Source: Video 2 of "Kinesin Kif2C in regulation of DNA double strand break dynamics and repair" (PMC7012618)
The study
The authors ask whether Kif2C (MCAK), a kinesin that depolymerizes microtubules and is mainly nuclear in interphase, has any part in the response to DNA double strand breaks in cultured human cells. They use laser micro-irradiation, ionizing radiation and drugs to damage DNA, and live imaging to follow labelled proteins.

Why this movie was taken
It compares wild-type Kif2C with 53BP1, a DNA repair protein used in this paper to mark sites of double strand breaks, in living cells treated with etoposide, which induces breaks. The matching figure names the cells as U2OS. The same small field appears to be shown twice: green on the left, most likely fluorescent Kif2C, and red on the right, most likely mApple-53BP1; the colours are inferred from the methods, not stated for this movie. Foci in this study were generally imaged by spinning disk confocal as z-stacks and shown as maximum projections. The frame interval and scale of this movie are not given, and no clock is printed.

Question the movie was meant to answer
How does the Kif2C signal compare with the 53BP1 signal in position, and over time?

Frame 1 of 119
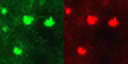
This is probably part of the nucleus of a living U2OS cell, where etoposide traps topoisomerase II on DNA after it has cut both strands, leaving some cuts as double strand breaks. From other work, ATM signalling and histone ubiquitination around a break build a chromatin platform that gathers many copies of 53BP1, which shields the ends and favours end joining. Kif2C is best known for using ATP to peel tubulin off microtubule ends, notably in mitosis; the experiment asks whether it also joins these repair sites and stays with them over time.

The damage response is already established at the start, since 53BP1 is concentrated in four compact foci above a weak diffuse pool. Kif2C, assuming the channels are as inferred, is enriched at the same four sites and even shares their outlines, including the small projection on one of the two large neighbouring foci. That irregular shape may reflect several repair domains lying together. A fifth, weaker Kif2C spot has no clear 53BP1 partner, so the Kif2C signal is probably not just 53BP1 bleed-through. Overlap in a probable maximum projection shows proximity, not binding, and one frame cannot show which protein arrived first.

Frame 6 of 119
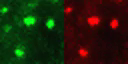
Kif2C and 53BP1 move and change shape together, as expected if both are held on the same damaged chromatin. The focus that had a projection is now a smooth oval in both signals, its large neighbour has widened, and the one nearest the edge has gained a short extension. A repair domain is a cluster of protein on flexible chromatin, so it could have folded in, or simply turned relative to the viewing axis. The field was unchanged through frame 4, probably one image repeated, so these differences may be a single time step and the path between them is unseen.

Three foci shift in roughly the same direction, probably from drift or nuclear movement, but the edge focus moves differently, so local chromatin motion or nuclear deformation may add to it. No focus splits, merges or disappears. The weak Kif2C spot persists without clear 53BP1, so it is unlikely to be momentary noise. Matched outlines alone cannot exclude bleed-through at the bright foci.

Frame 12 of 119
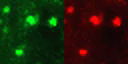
Kif2C and 53BP1 stay together while the damaged chromatin rearranges. The largest focus, a broad block before, now has a tighter core with a dimmer lobe on the side facing its neighbour, and both proteins show it. Part of the repair domain may have loosened, or a smaller domain that overlapped it in projection may now be seen separately; nothing has detached. The neighbour has become stockier and the lowest focus a short bar, again in both signals.

The three upper foci shift in a similar direction while the lowest barely moves and the weak Kif2C spot goes the other way. Stage drift alone cannot do that, so nuclear rotation, deformation or local chromatin motion must contribute.

That weak spot is fainter and still lacks clear 53BP1, and Kif2C haze beside the lowest focus also has little 53BP1 match. A faint spot at the field's edge now shows both proteins; it probably moved into view, though new assembly is possible.

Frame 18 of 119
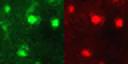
Kif2C now extends beyond the repair foci where 53BP1 largely does not. A faint Kif2C strand rises from the largest focus, with only a slight 53BP1 bulge at its base, and the earlier haze beside the lowest focus has become an arc with almost no 53BP1. This could be a loosely held Kif2C pool next to the damaged chromatin. Alternatively, cytoplasmic Kif2C above or below the nucleus, perhaps on microtubules, could overlap in projection. The weak Kif2C-only spot again moves against the foci and is now elongated, so it is probably not tied to the same chromatin.

At the foci themselves, the two proteins still match. The largest keeps its dim lobe, its neighbour is more compact and the lowest has become an oblique wedge. All four shift broadly the same way, but the lowest and the neighbour go further, so drift alone does not explain the movement. Spots carrying both proteins have brightened at two field edges, through entry into view or new accumulation.

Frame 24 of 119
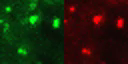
The repair domains keep both proteins as they remodel, while the Kif2C outside them turns over or moves faster. The lowest focus, a wedge before, now shows two lobes joined by a bridge in both signals. 53BP1 chromatin may be starting to divide there, or two touching domains may have turned into view; they have not separated. The largest focus has lost much of its dim lobe and tapers on one side, and its neighbour has elongated, again in both proteins.

The Kif2C strand no longer reaches the largest focus, leaving a detached patch without clear 53BP1, and the arc beside the lowest focus has nearly vanished. That fits a loosely held or extranuclear pool better than a stable part of the foci.

The weak Kif2C spot, now two beads, shifts this time with the upper foci, which weakens my earlier argument that it is not tied to the same chromatin. The lowest focus moves in a different direction from those three, consistent with nuclear rotation or deformation. At one field edge, a spot carrying both proteins is clearer, while others have dimmed.

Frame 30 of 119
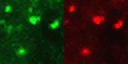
The damaged chromatin keeps remodelling reversibly, and Kif2C follows 53BP1 through each change. The lowest focus, two bridged lobes before, is now one rounded body in both signals, so my suggestion that it was starting to divide looks less likely: its lobes have probably drawn together, or lined up along the viewing axis. The largest focus has regained a lobe on the side facing its neighbour, now a distinct bud joined by a narrow neck. The neighbour has changed from an upright block to two oblique, touching lobes. Both proteins show all of this, consistent with large foci containing several flexibly linked repair domains.

The neighbour shifts toward the largest focus while the other foci barely move, so its chromatin, or that part of the nucleus, probably moves locally.

Away from the foci, the Kif2C patch above the largest focus shrinks to a small spot and the two beads blur into a diffuse patch, both still without clear 53BP1. This Kif2C pool remains less stable than the shared foci.

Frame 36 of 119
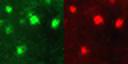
The larger repair domains become more compact, and Kif2C stays with 53BP1 as they do. The bud on the largest focus is no longer distinct and the whole focus is now a blunt, rounded block. Its neighbour's two lobes have become one upright oval, again in both signals. Flexibly linked domains have probably drawn together or lined up along the viewing axis, so this need not mean permanent fusion.

The lowest focus has tightened and shifted differently from the upper foci, again pointing to nuclear deformation or local chromatin motion. A weak Kif2C loop now sits beside its core, while 53BP1 shows only a slight extension there.

A Kif2C spot without clear 53BP1 now touches the largest focus. It may be the one previously above it, but its path is unseen and contact in projection does not show recruitment. The diffuse Kif2C patch has condensed into a rounder spot, still without clear 53BP1, so the Kif2C-only pool keeps reorganizing. At the upper edge, a spot carrying both proteins probably moved into view.

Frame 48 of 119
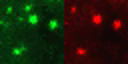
Kif2C and 53BP1 stay paired in the repair foci, while a strong Kif2C-only accumulation appears nearby. Above the largest focus, a Kif2C patch condenses into a spot at least as bright as the Kif2C in the dimming upper focus, yet 53BP1 there is barely above background. Such uncoupling is hard to explain by 53BP1 bleed-through. The spot may be the one that touched the largest focus, now moved away, or a separate cluster.

The upper focus farthest from the large pair shrinks and dims in both signals, late in the interval. Its repair platform may be disassembling, though part of it could have left the imaged depth.

The lowest focus flattens into a bar in both signals, while its Kif2C loop opens into an arm that 53BP1 does not follow. The round Kif2C-only patch stretches into a streak and nearly disappears. The dimming focus moves opposite to the other three, so nuclear deformation or local chromatin motion is still needed.

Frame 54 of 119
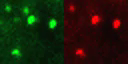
The two large repair domains tighten, and Kif2C again follows 53BP1. The largest focus becomes a smaller block with a dim shoulder on the side facing its neighbour, while the neighbour contracts into a bright oval, all in both signals. Chromatin compaction could do this, as could rotation or better focus.

The lowest focus, a flat bar before, is now a wedge with a tail that both proteins share. The Kif2C-only arm on its opposite side is gone, supporting a less stable Kif2C pool than the one in the foci.

The strong Kif2C spot persists with barely any 53BP1. It elongates and moves closer to the largest focus without touching it, and shares that focus's sideways shift, so it could lie in the same part of the nucleus. The weak streak fades into a diffuse patch.

The dimmed upper focus keeps both proteins and softens slightly in both, with no further clear loss, so its disassembly, if real, has not gone to completion. The foci shift by different amounts, again requiring more than drift.

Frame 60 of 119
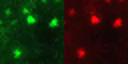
Kif2C still follows 53BP1 as the repair domains reshape. The largest focus loses its dim shoulder and becomes a wedge, its neighbour changes from an oval to a triangle with a broad base, and the lowest focus draws in its tail to form a compact, uneven body, all in both signals. The linked domains are probably folding or turning relative to the viewing axis.

The upper focus dims further and spreads slightly in both proteins, which fits continuing disassembly, though partial loss from the imaged depth remains possible. It moves well toward the lowest focus while the largest barely shifts, so local chromatin motion or nuclear deformation still contributes.

The strong Kif2C spot becomes more compact and stays close to the largest focus. Faint 53BP1 now lies between them, and Kif2C is about as strong there, so even this weak 53BP1 has its Kif2C partner. Only the spot itself carries Kif2C far in excess of 53BP1: the mismatch runs one way, as expected if a Kif2C-only pool sits beside shared structures. The weak Kif2C-only patch shifts and stretches, still without clear 53BP1. At the upper edge, spots carrying both proteins appear, probably by moving into view.

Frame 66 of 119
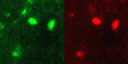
The two large repair domains draw closer together, and Kif2C stays with 53BP1 in both. The largest focus goes from a wedge to a flattened oval and its neighbour from a triangle to an oblique oval, with matching outlines. All four foci shift the same way along one axis, but these two converge along the other, so local chromatin motion or nuclear deformation must add to any drift. They do not touch.

The lowest focus shrinks and dims in both signals, and Kif2C again extends an arm from it where 53BP1 is only a faint haze. The upper focus also contracts to a small, weak remnant of both proteins. Partial disassembly could explain both losses, as could movement out of the imaged depth.

The strong Kif2C spot stretches and separates from the largest focus, weakening my suggestion that they share a nuclear region. A faint 53BP1 patch beside it carries Kif2C of about equal strength, so the two proteins are again paired there and only the spot is Kif2C-rich. Kif2C spots at the upper and side edges also lack clear 53BP1, so Kif2C accumulation does not always mark a 53BP1 focus.

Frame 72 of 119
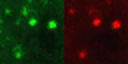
The two large repair domains round up, and Kif2C matches 53BP1 in both. The former largest focus goes from a flattened oval to a smaller, nearly round body, and its neighbour from an oblique oval to a blocky round one that now looks slightly larger. In other work 53BP1 foci were proposed to behave like liquid droplets, but hours-old clustered foci fused slowly and usually without becoming spheres, which favours self-interaction of chromatin-bound 53BP1 (PMC10620078). Rounding here could reflect cohesion, but chromatin folding or a turn relative to the viewing axis fits equally well.

The upper focus brightens and fills out in both signals, which weakens my idea that it was disassembling; its dimming was probably at least partly movement in depth. It moves away from the large pair while they shift slightly the other way, so nuclear deformation or local motion persists.

The lowest focus contracts to a compact spot in both proteins, with the neighbouring Kif2C-only arm now a weak loop. The strong Kif2C spot dims and stretches. The faint 53BP1 beside it is clearer, now a short bar, and Kif2C shows the same bar, so the weak structure is shared while the spot remains Kif2C-rich.

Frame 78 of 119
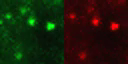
The repair domains lose their rounded form, and Kif2C follows 53BP1 as they do. The former largest focus narrows to a taper and dims somewhat, while its neighbour, now clearly the biggest, becomes an angular body with a notched side, in both signals. The rounding I linked to droplet-like cohesion did not last, so folding or turning of linked domains remains at least as likely.

The upper focus brightens again in both proteins and moves well toward the lowest focus, while the large pair shift only slightly and in partly different directions. Nuclear deformation or local chromatin motion probably contributes. The lowest focus softens and spreads in both signals, and its Kif2C-only loop almost vanishes, again suggesting a less stable pool.

The strong Kif2C spot dims into a diffuse body. The faint 53BP1 beside it now forms small grains, each with Kif2C at least as strong: one lies on the flank of the Kif2C body, the other coincides with a separate weak Kif2C satellite, possibly a minor repair site. A brighter Kif2C spot at the side edge lacks clear 53BP1.

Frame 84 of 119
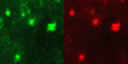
Two small repair domains become compact again, and Kif2C and 53BP1 do so together. The upper and lowest foci, both soft before, are now tight, brighter spots in both signals, so their earlier fading was probably reversible reorganization or movement in depth rather than lasting disassembly. The former largest focus shrinks at the same time while its neighbour fills out into a block with a corner projection, again in both proteins, so a uniform focus change cannot explain everything.

The upper and lowest foci move apart, reversing the upper one's last displacement, while the large pair shift only slightly. This back-and-forth fits nuclear deformation or constrained chromatin motion.

The diffuse Kif2C body gives way to a smaller but brighter spot with haze above it, both without clear 53BP1; the body may have condensed, or another cluster may have come into view. The satellite beside it still carries both proteins, and its 53BP1 is now more compact, which strengthens the case for a separate minor repair site. The Kif2C spot at the side edge also becomes diffuse, so the Kif2C-only pool remains changeable.

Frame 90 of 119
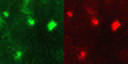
Kif2C continues to follow 53BP1 as the repair domains reshape. The biggest focus changes from a block to an oblique, ragged-edged body and the former largest gains a small bud, with matching outlines in both signals. The upper focus shrinks and tilts, while the lowest loosens into a core with a dim tail, again in both. The compactness both had just gained was temporary, which fits flexible domains folding or turning better than steady assembly or loss.

The upper and lowest foci approach each other, reversing their last separation, while the former largest barely moves. This again suggests nuclear deformation or constrained chromatin motion.

Above the former largest focus, the bright Kif2C-only spot is gone, and Kif2C forms a strand with a bent foot. Faint 53BP1 makes an oblique band that coincides with the foot, but it does not follow the strand upward, so a shared structure and a Kif2C-only one probably adjoin there. The satellite carrying both proteins is no longer distinct, which weakens my case for a stable minor repair site; it may have spread into the band or left the imaged depth.

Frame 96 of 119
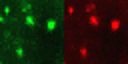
The Kif2C-only strand above the former largest focus disappears, leaving minor structures that carry both proteins. The bent foot gives way to two weak Kif2C grains and the 53BP1 band to two grains at the same positions and about equally strong. The closer match comes from losing the extra Kif2C rather than from Kif2C newly reaching 53BP1, since the band already had Kif2C. Two compact shared grains revive the case for small repair sites there, although grains at other depths could overlap in projection.

The main foci again reshape in both signals: the former largest expands into a broad oblique body, the biggest tightens into a block, the upper one lengthens into a tapered rod and the lowest draws in its tail. All four shift the same way, but the upper and lowest go farthest while the biggest hardly moves. Rigid in-plane rotation should also push the upper and lowest apart sideways, which is not seen, so nuclear deformation or tilt is more likely.

At the side edge, Kif2C condenses into a bright spot without clear 53BP1, so a Kif2C-only pool persists.

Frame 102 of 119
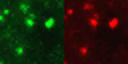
Kif2C and 53BP1 stay paired as the repair domains reshape. The biggest focus turns from a block into an oblique body with two joined lobes. The former largest shrinks to a compact core with a dim satellite above it, and the upper and lowest foci round up, all in both signals. The satellite could be a small domain partly released from the former largest, or one of the grains above displaced toward it. The other grains persist as a cluster in which 53BP1 forms a flat band that Kif2C also fills; Kif2C adds a branch toward the focus where 53BP1 is weak, so a Kif2C-only part has returned beside the shared one.

The upper focus and the former largest move toward the lowest, while the biggest and lowest move the opposite way. Drift plus rigid in-plane rotation cannot produce this pattern, so local chromatin motion or nuclear deformation is needed.

Faint 53BP1 now appears near the side-edge Kif2C spot, so calling that spot Kif2C-only is less secure. Late recruitment or newly visible neighbouring chromatin could explain it.

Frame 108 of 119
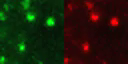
Kif2C and 53BP1 again reorganize together at the repair foci. The dim satellite above the former largest focus is no longer separate; that focus has moved into its place and gained a notched upper edge in both signals. The satellite was probably a flexibly linked domain that rejoined it or lined up with it in projection. The biggest focus rounds and shrinks, the lowest regains a tail away from its core, and the upper one fades to a narrow remnant, all in both proteins. The upper focus has recovered before, so this need not be lasting disassembly.

All four shift the same way, the former largest and upper most and the biggest hardly at all, which fits drift plus nuclear deformation or local chromatin motion. Two spots carrying both proteins become clearer at the lower edges, probably by entering view.

The side-edge Kif2C widens into two lobes while its faint 53BP1 disappears, so I saw no lasting recruitment there.

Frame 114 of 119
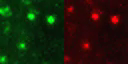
Kif2C and 53BP1 stay together in the main repair foci, but the Kif2C-only pool now gathers against one of them. The upper focus recovers from a narrow remnant to a compact 53BP1 spot, again arguing against lasting disassembly. Its Kif2C now joins a broad, lobed cluster because the side-edge Kif2C and this focus have moved toward each other. 53BP1 fills only one lobe, so the cluster probably combines a repair site with separate Kif2C, by contact or by overlap in projection.

The former largest focus loses its notch and rounds up, with a faint arm beside it ending in a small grain, both carrying the two proteins. The lowest dims and draws in its tail in both signals. The cluster above the former largest recedes to the edge of view in both proteins.

The biggest and lowest foci move opposite to the upper one, so nuclear deformation, rotation or local chromatin motion contributes. A weak Kif2C streak appears elsewhere with only diffuse 53BP1, and at one lower edge Kif2C stays strong while its 53BP1 weakens, so the extra Kif2C is not confined to one place.

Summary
Etoposide traps topoisomerase II on cut DNA, and some cuts become double strand breaks. From other work, ATM signalling and histone ubiquitination then gather 53BP1 on the surrounding chromatin. In what is probably part of a U2OS nucleus, four 53BP1 foci already exist at frame 1, each enriched in Kif2C (channels inferred), so recruitment itself is not seen. The file holds only 20 distinct images, each repeated for about six frames, so paths between them are unseen. All four foci last to the end, with no lasting split or merger among them. They remodel reversibly: the largest carries a bud at frame 30, is a wedge at 60, small at 90 and round at 114, while its neighbour becomes the biggest by 78. The upper focus dims at 60 to 66 and at 108 but recovers each time. The bright areas of the former largest and lowest foci end at roughly half their starting size in both signals; partial repair, bleaching or change in depth could contribute. Kif2C outside the foci changes more, including a strong spot from about frame 48 that weakens by 78, is small but bright at 84 and gone by 90. Foci move unequally, so local chromatin motion or nuclear deformation adds to any drift. Frame interval is unknown, so speeds cannot be given.

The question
The movie answers partly. In position, Kif2C overlaps 53BP1 at all four main foci and matches their outlines (frames 1, 30, 60, 90, 114). Over time, the two signals move, reshape, dim and recover together. The mismatch runs one way: Kif2C also forms spots and strands with little or no 53BP1 (frames 1, 48, 60, 90), and at frame 114 a Kif2C cluster extends well beyond the upper 53BP1 focus, but even faint 53BP1 always has Kif2C at least as strong as displayed. Away from this Kif2C-only signal, the ratio of the two is close to constant across bright and weak foci, and the faint background shares fine texture. Tight co-assembly could give this, and so could 53BP1 signal leaking into the Kif2C channel. The Kif2C-only structures exclude bleed-through as the sole source, not at the foci, whose brightest parts are also saturated. Video 1 of the study shows Kif2C gathering along a laser track, which supports recruitment separately. Arrival order, binding, function and dependence on etoposide remain unanswered without focus formation or an untreated cell.

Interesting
First, Kif2C accumulates without clear 53BP1 (frames 1, 48, 60). These could be breaks lacking 53BP1, nuclear clusters, or cytoplasmic Kif2C overlapping in projection; Video 1 does show a cytoplasmic pool. I am confident of the mismatch, not its cause. Single optical planes with γH2AX, a nuclear envelope marker and labelled tubulin would separate these.

Second, no 53BP1 structure lacks Kif2C, including the weak grains above the former largest focus. Their closer match at frame 96 comes from loss of the neighbouring Kif2C-only signal, not from late Kif2C arrival. I am confident of this one-way relation, but not whether it is biology or crosstalk. Cells expressing only one of the two labels, imaged in both channels, would decide it.

Third, the foci bud and become compact reversibly while keeping both signals, perhaps as flexibly linked repair domains. In other cells, super-resolved 53BP1 foci include compact, largely stationary ones and amorphous ones that change shape and contain subcompartments (PMC12461648). I am confident of the shape changes in projection, less so of real folding. Super-resolution 3D tracking could test folding, and acute Kif2C depletion or an ATPase-dead mutant could test whether Kif2C drives focus movement or remodelling.

